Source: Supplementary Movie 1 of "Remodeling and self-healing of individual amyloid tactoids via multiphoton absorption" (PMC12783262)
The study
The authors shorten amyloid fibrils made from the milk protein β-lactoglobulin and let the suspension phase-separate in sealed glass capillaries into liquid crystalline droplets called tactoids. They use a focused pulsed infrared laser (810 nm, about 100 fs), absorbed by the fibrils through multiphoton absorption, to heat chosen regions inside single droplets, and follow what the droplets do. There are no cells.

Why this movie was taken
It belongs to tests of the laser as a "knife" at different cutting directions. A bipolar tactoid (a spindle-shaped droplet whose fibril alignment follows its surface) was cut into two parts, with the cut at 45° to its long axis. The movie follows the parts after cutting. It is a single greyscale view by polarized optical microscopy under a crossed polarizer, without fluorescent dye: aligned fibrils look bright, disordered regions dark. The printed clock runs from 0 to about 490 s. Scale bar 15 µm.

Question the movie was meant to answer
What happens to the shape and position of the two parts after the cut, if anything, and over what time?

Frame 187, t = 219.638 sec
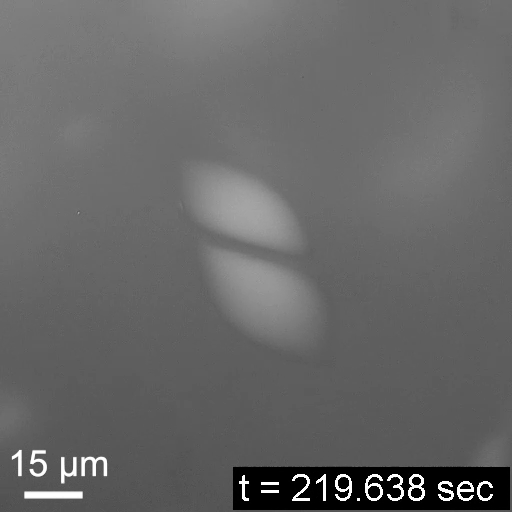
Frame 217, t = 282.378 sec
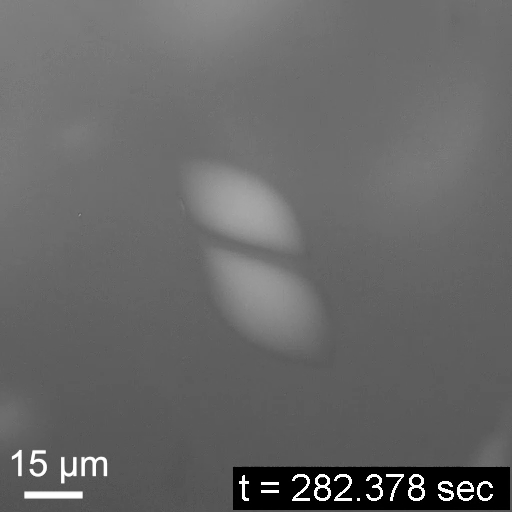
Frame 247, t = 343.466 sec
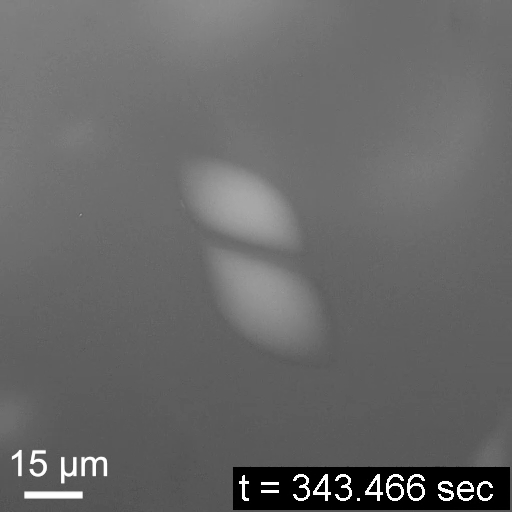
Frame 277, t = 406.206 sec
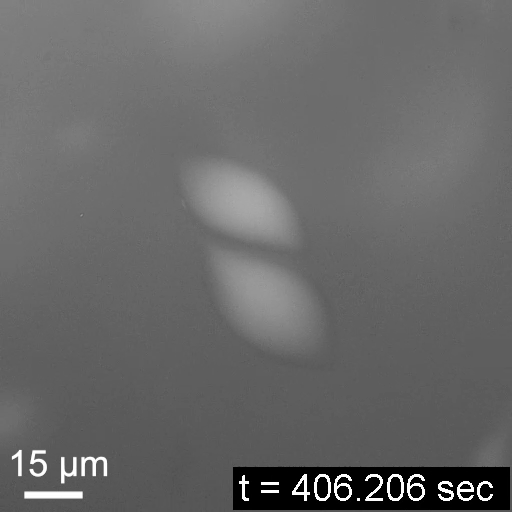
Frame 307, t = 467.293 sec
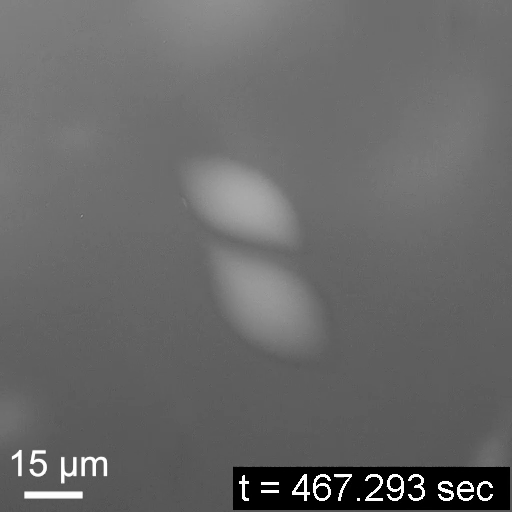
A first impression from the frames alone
The daughters keep moving apart after most of the shape relaxation is over. Seen: after about 220 s the bright areas keep nearly constant size, and each daughter's facing and outer edges move the same way. Their centres still separate by almost 4 µm more, slowing to about half a micron per minute. The gap stays open and widens to nearly 5 µm. Established: merging would lower interfacial energy, and a drop relaxing alone in viscous fluid has no reason to translate, so sustained motion in opposite directions needs an interaction between the two or an outside force. Inference: one candidate is hydrodynamic, with the convex faces bulging into the gap and squeezing its fluid. That should fade with the shape change, yet separation seems to outlast it. Other candidates are drift in a concentration gradient left by fibrils the laser disordered or fragmented, swelling of the disordered layer, or slow hidden reshaping in depth. The background does not predict a slow apparent repulsion, so this is the least explained behaviour here.

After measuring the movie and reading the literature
Halves of a laser-cut droplet move apart
In the one spindle-shaped liquid crystal droplet filmed after a laser cut, the halves kept moving apart and their gap kept widening for eight minutes, but the motion slowed along with their remaining shape change, so it need not be a separate repulsion.

The main caution first: a test that I added shows that the late separation is not shown to outlast reshaping. It concerns 1 of 1 filmed bipolar cut.

Seen: after an oblique laser cut, the two halves of a spindle-shaped amyloid droplet keep moving apart. From 220 to 490 s their centres separate from 22.0 to 26.2 µm; fixed thresholds give 2.7 to 4.0 µm more, and registration gives 3.8 µm, with the upper going up and the lower down. The minimum gap widens at every sampled time under four outlines, for instance from 4.0 to 6.7 µm. Background differences are about 0.3 µm. The rate falls from 1.7 to 0.5 µm per minute.

The direction changes. Early on the halves slide along the cut and turn; later, motion is mainly normal to the gap, although a little sliding remains. The upper half moves with nearly constant width, while the lower half also lengthens along the pair axis.

Does separation outlast reshaping? Some measures say so: its time constant is 263 s, longer than for sliding or rotation. But aspect ratio constants overlap it. In 60 s steps without a shared end point, normal motion and the lower half's shape change fall nearly in proportion until 460 s, and shape and orientation together account for 98% of the variance in separation. That is association between smooth trends, but it removes the need for a separate repulsion.

Cholesteric cuts give a contrast. In Movies 5 and 8 the pieces lengthen and their centres move apart, but 3 of 3 measured gaps narrow, and the pieces rejoin. Movies 6 and 7 also rejoin. So direct bulging explains lengthening there, but not a widening gap here. My preferred reading is indirect coupling to continuing relaxation, perhaps in depth. A composition gradient from the melted slab, tilt in depth and mass exchange between faces remain possible. All mechanisms are untested.

The paper says only that the bevelled half regains a spindle within 400 s. Supplementary Fig. 8 shows before and after images without distances; Fig. 7d gives one end-point distance in z for another bipolar cut. Supplementary Figs 19-21 plot temporary lengthening after cholesteric cuts, the nearest known result. What is left as new is narrow: a widening, unhealed gap in one bipolar droplet. Relaxation of single tactoids is known. Tracers, depth stacks and more bipolar cuts would decide.

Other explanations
B. Composition or osmotic gradient left by the melted slab (about 0.25). For: roughly symmetric, gap-normal, slow, decaying; the paper says exposure disorders or dissolves mesogens. Against: no concentration imaged, sign of motion unknown, proportionality to shape change does not require it, and 3 of 3 measured cholesteric gaps narrow after comparable exposure.
C. Tilt, settling or overlap in depth (about 0.2). For: single plane; gap floor falls 15 to 1 grey levels; Supplementary Fig. 7d shows another bipolar pair stacked in z with differently oriented axes. Against: floor is already 3.6 at 220 s.
D. Dissolving on one face and growing on the other (about 0.1). Steady areas do not exclude it.
E. Background flow, drift, threshold or compression artefact (about 0.05): background differences 0.3 µm; four outlines and registration agree.
F. Residual heat: excluded, thermal diffusion over tens of µm takes well under a second (established knowledge).

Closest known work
Nearest: PMC12783262 (opened, source). Same material; pieces move apart temporarily after cholesteric cuts, plotted as lengthening. Left as new: in the bipolar cut the gap itself widens and the halves do not rejoin within 490 s.
PMC9120485 (opened by keyword): single-exponential shape relaxation of amyloid tactoids and of break-up fragments; no fragment separation in the passages read.
PMC10402192 (opened by keyword): diffusiophoresis of condensates in imposed salt gradients; a possible mechanism, no cut.
PMC11223496 and PMC7591495: abstracts only.

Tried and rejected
'Separation outlasts shape relaxation', which my first version left open, is not supported by a check. For it: separation time constant 263 s versus 123 s (sliding) and 156 s (lower orientation), and aspect ratio rates after 420 s near zero (+0.007±0.007, -0.012±0.008 per min) while separation is 0.48±0.04 µm/min. Also for it: regression on aspect ratio alone leaves +0.39 µm in the last epoch. Against it: aspect ratio time constants about 230 s with wide intervals, residual shape change above the null, and adding orientation cuts that excess to +0.08 µm.
Other failures: phase correlation (library argument); shape index forced to zero at the end; final-frame registration also shares an end point; exponential gap fit unconstrained; Movie 8 whole-pair outline gave no gap, replaced by profiles, where frame 95 failed because averaging crossed a field rotation. Movies 6 and 7 were viewed, not measured.

